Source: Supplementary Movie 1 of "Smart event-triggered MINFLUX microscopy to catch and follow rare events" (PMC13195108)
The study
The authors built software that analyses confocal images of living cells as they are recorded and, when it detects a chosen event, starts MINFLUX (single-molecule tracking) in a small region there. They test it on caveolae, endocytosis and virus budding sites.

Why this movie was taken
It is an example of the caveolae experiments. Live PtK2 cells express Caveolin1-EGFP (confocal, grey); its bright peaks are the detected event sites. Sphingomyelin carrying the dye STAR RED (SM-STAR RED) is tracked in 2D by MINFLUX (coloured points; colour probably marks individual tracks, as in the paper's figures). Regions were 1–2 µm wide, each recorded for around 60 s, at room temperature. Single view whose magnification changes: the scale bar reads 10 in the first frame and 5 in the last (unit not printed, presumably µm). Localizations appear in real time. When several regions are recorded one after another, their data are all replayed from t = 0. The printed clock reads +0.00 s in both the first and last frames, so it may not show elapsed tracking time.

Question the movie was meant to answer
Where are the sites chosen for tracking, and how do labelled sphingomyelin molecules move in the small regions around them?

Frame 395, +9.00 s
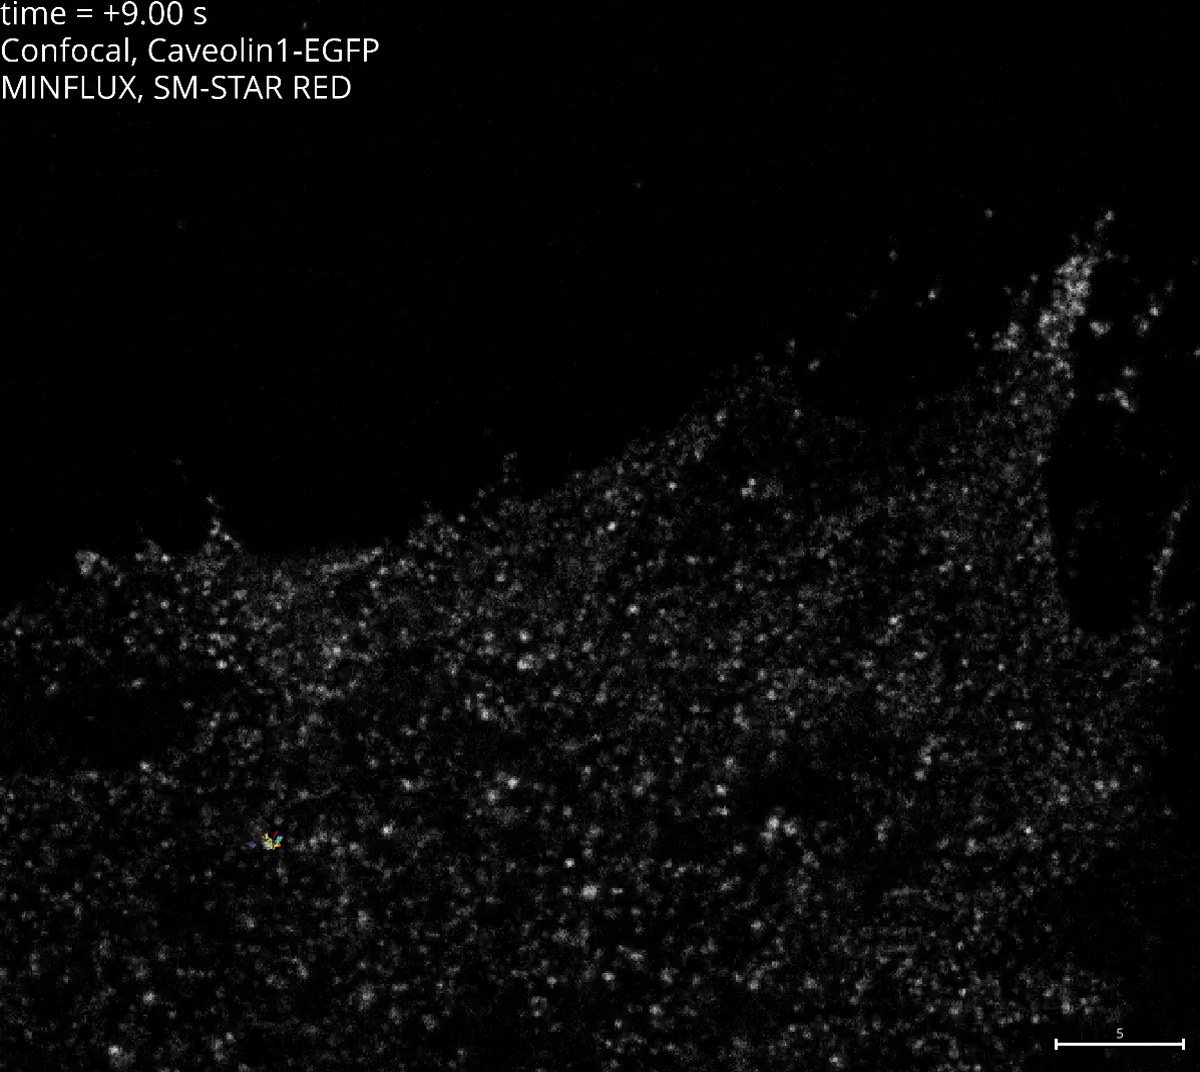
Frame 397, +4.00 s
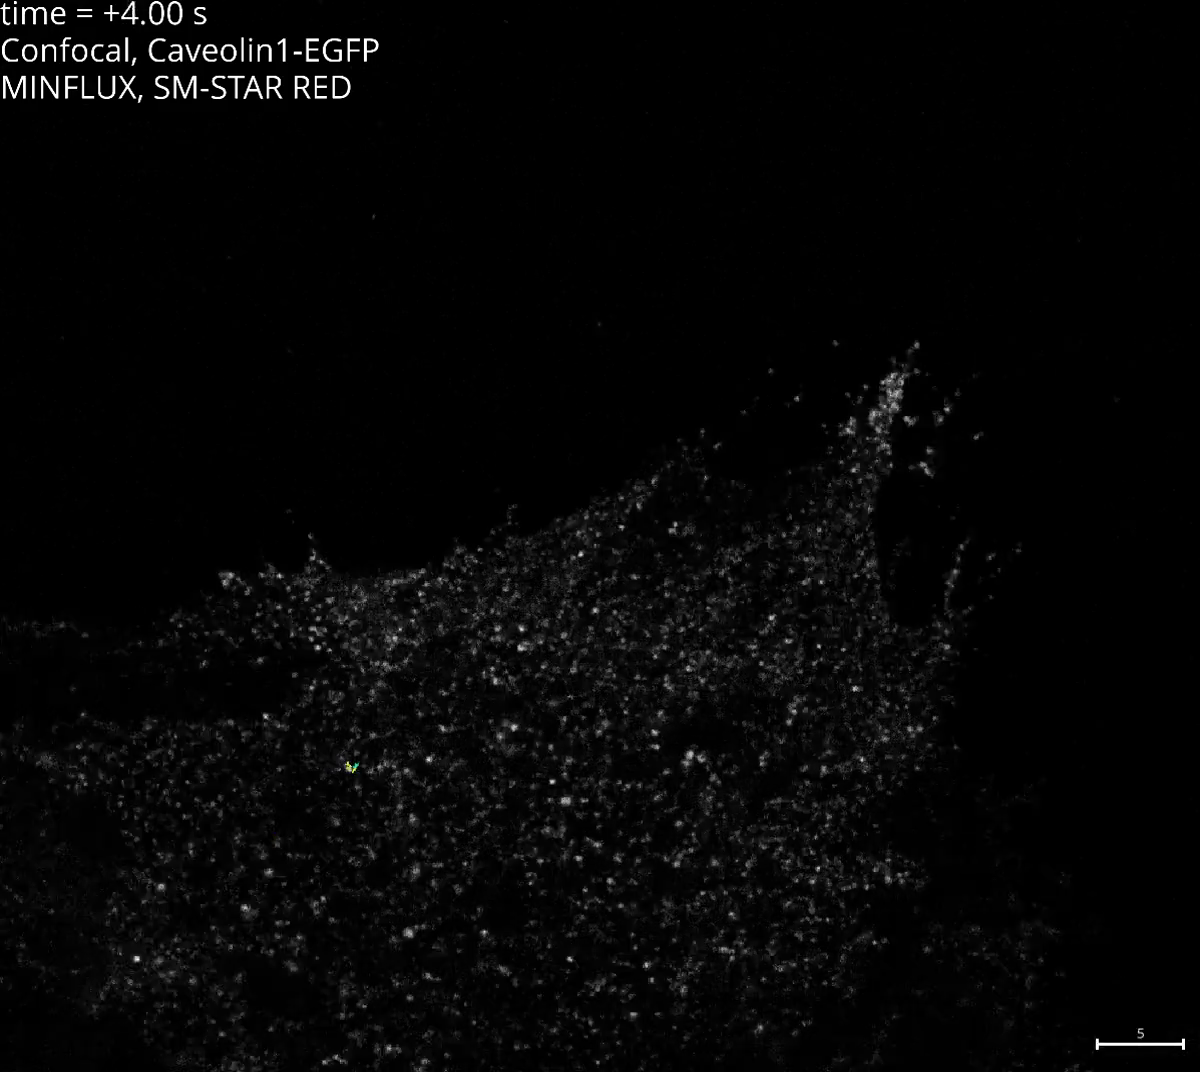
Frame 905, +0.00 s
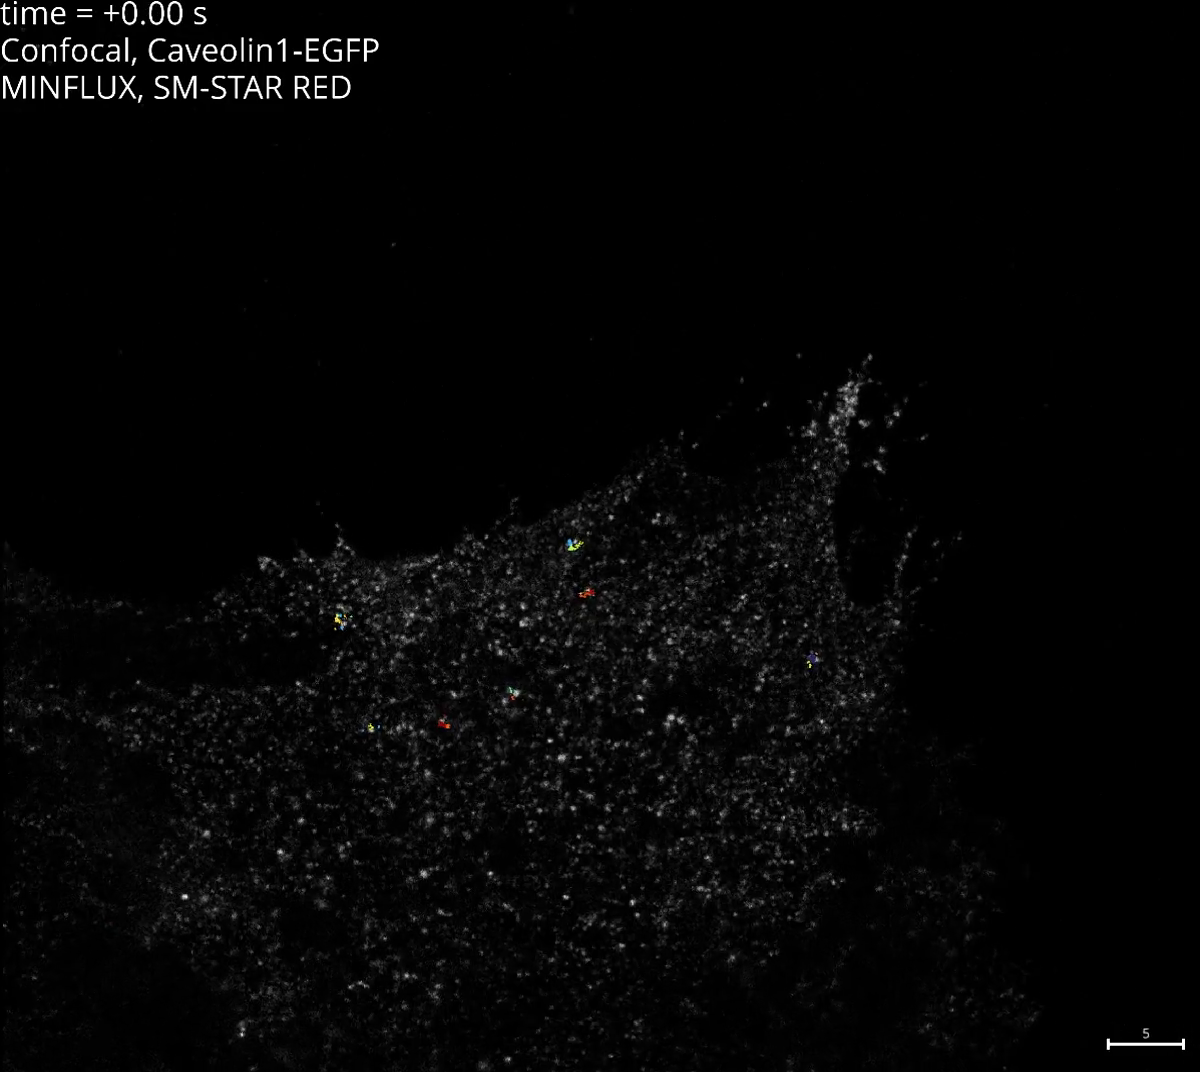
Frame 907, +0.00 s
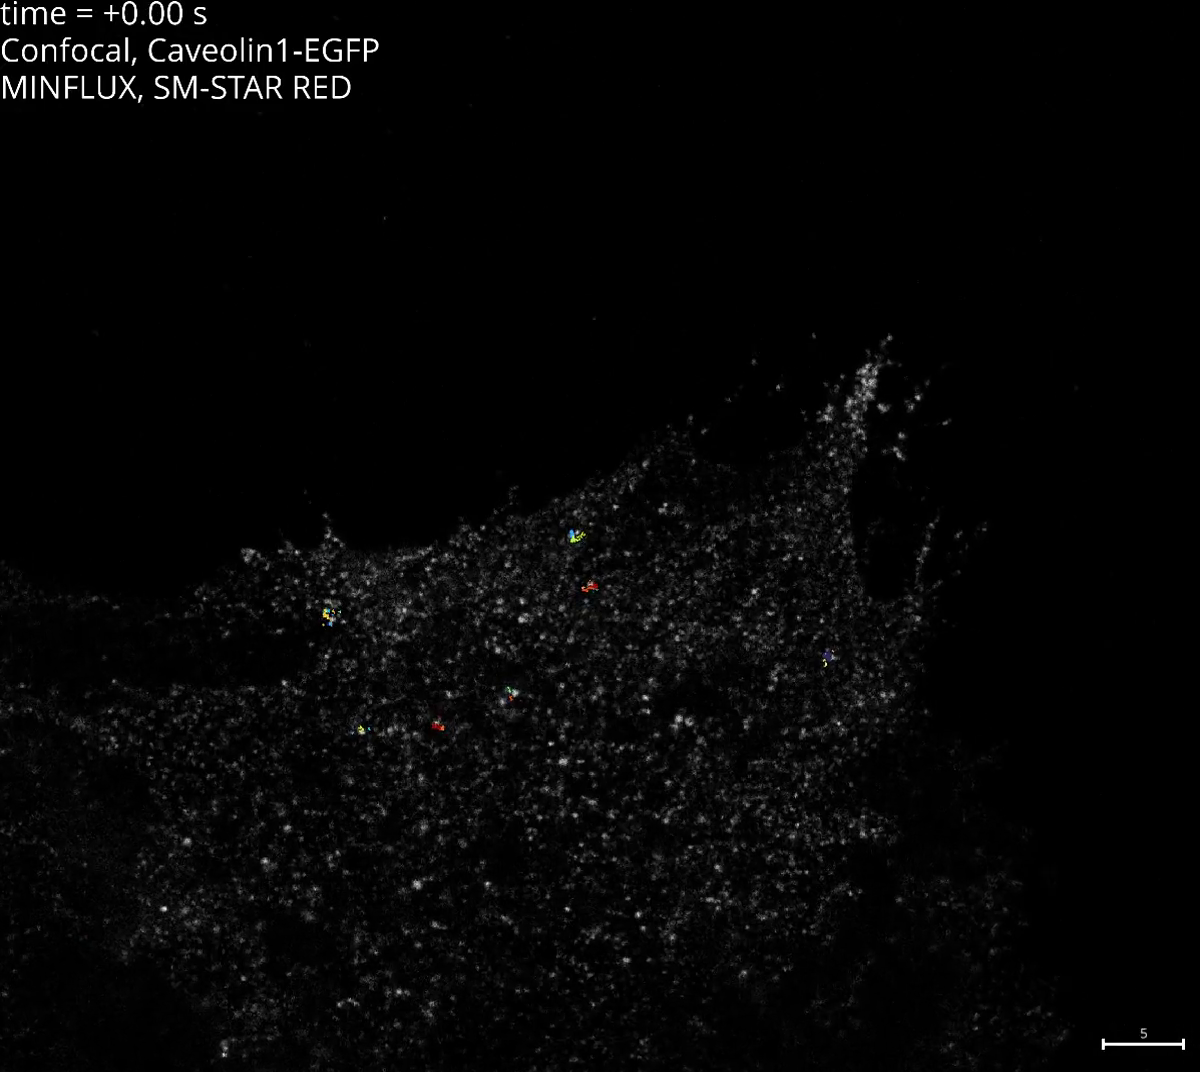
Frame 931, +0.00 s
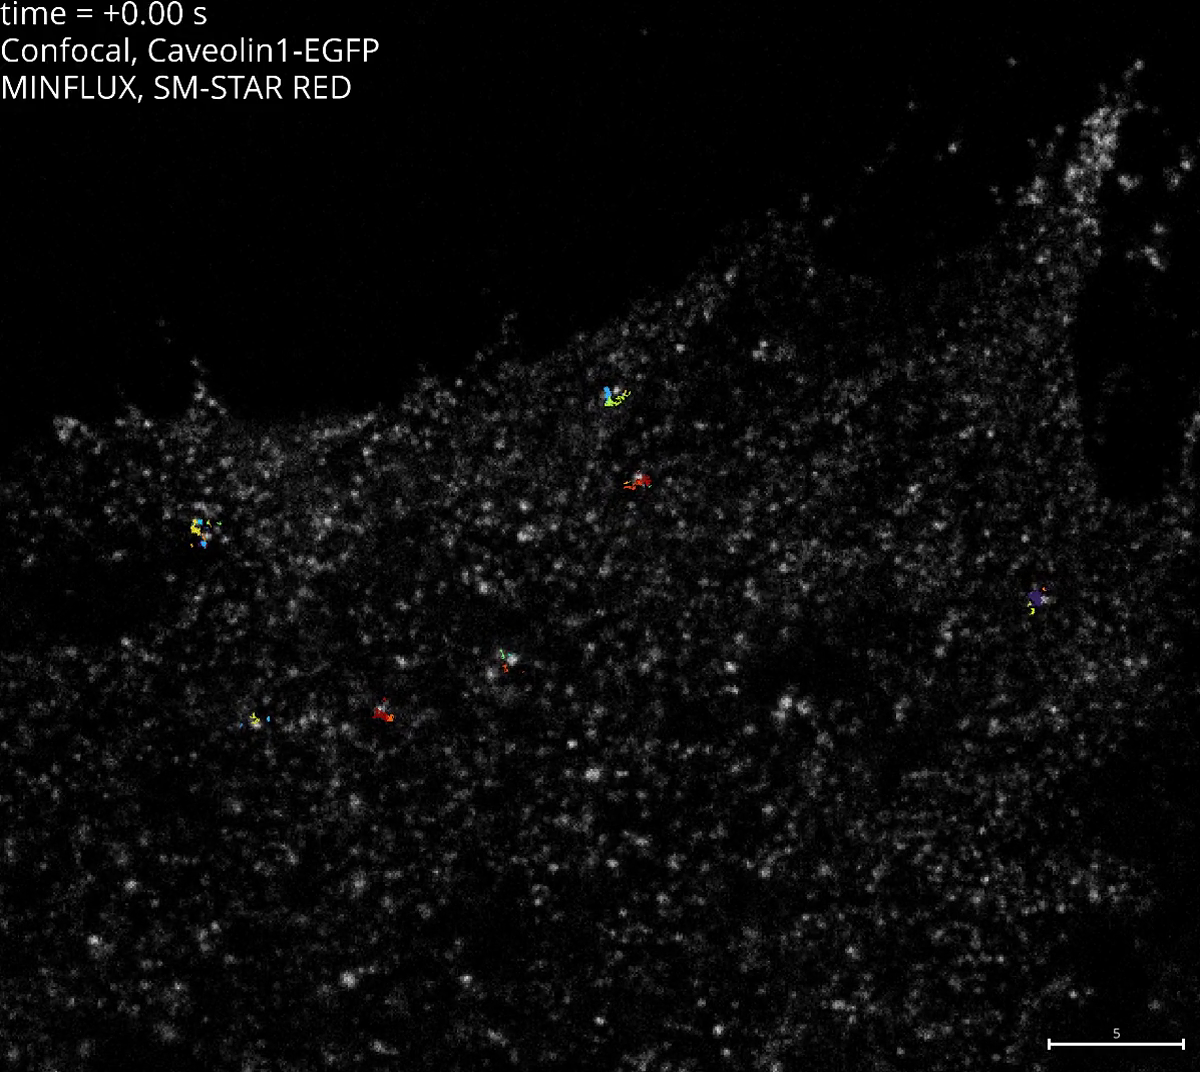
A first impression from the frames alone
Sphingomyelin is held in recurrent 50–90 nm spots that carry no detectable caveolin. My earlier notes recorded tracks collapsing into knots 50–90 nm wide beside the punctum rather than on it. At the fifth site a second knot formed about 55 nm from the first by about 25 s. At the seventh, several tracks piled onto one 70 nm spot within 4 s and one short path led away. Other tracks at the same sites wandered or crossed the punctum. Return of separate tracks to one spot suggests a fixed feature of the membrane rather than a chance slow walk. Inference: the feature could be a clathrin pit, an actin-bounded corral, a dim caveola missed by the confocal image, or a lipid domain. If so, caveolae may not be the main traps for this lipid here. Stuck dye or one molecule tracked repeatedly would look the same, and the short exiting path only weakly favours reversible holding.

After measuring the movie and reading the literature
Tight lipid-track knots are probably stuck dye
Six tight knots of lipid tracks lie beside caveolae at two of eight filmed sites, but five of the six are no wider than the blur of a motionless dye, another lipid shows more of them, and the authors already describe and discard such 'stuck' tracks, so the movie does not show sphingomyelin traps.

The tests that would settle this could not be run: fixed dye, raw track identities, and entry and exit steps. What the pixels show falls short of a sphingomyelin trap.

Most labelled sphingomyelin wanders, but at 2 of 8 independent sites (a ninth segment is a replay) some tracks collapse into round knots beside the caveolin spot. I measured six: five of 47-61 nm and one of 95 nm, in membrane without visible Caveolin1-EGFP.

Return is not supported. At the fifth site the second knot is 60 nm from the first, another place. At the seventh, several track colours share one centre, but only in the first few seconds. Apparent persistence is the display trail of about 30 s: the knot is gone by 38 s, leaving a faint green path that crossed the spot without being held. That is one crossing and weak evidence.

Width is the stronger test. A simulated motionless emitter with the paper's 9.5 nm noise, drawn the same way, gives 41-69 nm for 200 to 30,000 localizations. Five of six knots fit. The blue 95 nm knot does not: it needs about 15 nm, beyond the ROI-mean range of about 7.5-12 nm. It stays unexplained. Because localization numbers are unknown, the fit of the other five is consistency, not proof.

The other lipid argues against sphingomyelin specificity. In the DPPE movie, 8 of 8 sites have knots, usually 5-9 detector hits per snapshot against 0-4 for sphingomyelin. This is one cell each, with unmatched labelling and an approximate detector, and a trap shared by both lipids would also fit. Solid blobs also appear at caveolin-free random sites in Supplementary Fig. 10 (by eye).

The authors know these objects. Supplementary Note 8 describes tracks of a fluorophore 'seemingly stuck in the same place', of unknown source, and removes them; Supplementary Fig. 8 shows such knots rejected in red. Among kept tracks, Supplementary Fig. 15 shows sphingomyelin confinement about as common away from the caveola as at it, and DPPE more confined away. So confinement outside caveolae is already plotted. Blob-B-Gone, the nearest separate paper opened, describes the same blobs from immobile particles, re-tracked repeatedly.

Seen: six knots, no visible caveolin, five at noise width, knots with DPPE too, same-spot colours at two places. Untested: the cause. I infer stuck emitters for the group at about 75%, and real trapping at about 16%; short-lived lipid trapping is known and debated elsewhere. Nothing remains that is both new and supported.

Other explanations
1. Real transient trapping by a caveolin-poor structure (pit, actin corral, dim caveola, lipid domain), about 16%. For: paths touching a knot, same-spot superpositions at 2 places, blue knot above noise width, authors' remark on hop or trap diffusion. Against: 5 of 6 widths at noise floor, no re-visit after the first seconds at the seventh site, 1 later crossing unheld, DPPE shows more (against SM specificity only).
2. Emitter in an immobile vesicle or internalised spot, about 6%. For: could explain the blue knot; STAR RED membrane dye outlines buds of this scale in Movie 3. Against: 2D data, no marker, most knots too small.
3. Chance slow Brownian stretch, about 2%. Against: filled round knots unlike neighbouring tracks.
4. Display alone, about 1%. The roughly 30 s trail explains apparent persistence, not compactness.

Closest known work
Nearest, PMC13195108 (source, opened): same knots, called stuck tracks and removed; confinement away from caveolae plotted separately. Left as new: only the untested idea that separate molecules return to one spot, which the pixels do not support.
PMC10704905, Blob-B-Gone (opened, passages): immobile particles in MINFLUX give dense isotropic blobs tracked repeatedly, about 20% of traces in model-membrane data. Same shape and proposed cause; differs in beads and quantum dots, not SM in cells.
PMC12565826 (opened, passages; review): SM-ATTO647N confined in <20 nm regions for about 10 ms; other SM probes in PtK2 and T24 not confined in ~100 nm domains beyond 5 ms. Real SM trapping is known and debated, at much shorter times.
PMC4641872 (opened, passages): STED-FCS review; lipid trapping depends chiefly on lipid.
PMC12618476 (opened, passages): MINFLUX lipid-tracking parameters, cites Blob-B-Gone.
PMC4484492, PMC7060040 (search result only): actin-dependent lipid confinement; ~70 nm KRas domains.

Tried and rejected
Return to one spot: rejected at the fifth site (60 nm offset); not seen after the first seconds at the seventh. SM specificity: rejected. Nine independent sites: rejected, one is a replay. A full-frame scan returned no output and one matching script failed; replaced by checks. The detector also catches dense wandering patches, so counts are approximate, and SM and DPPE come from one movie each, in different cells, with labelling density not matched. Simulated diameters use independent Gaussian noise only. Random-site movies, fixed dye and raw localizations unavailable.

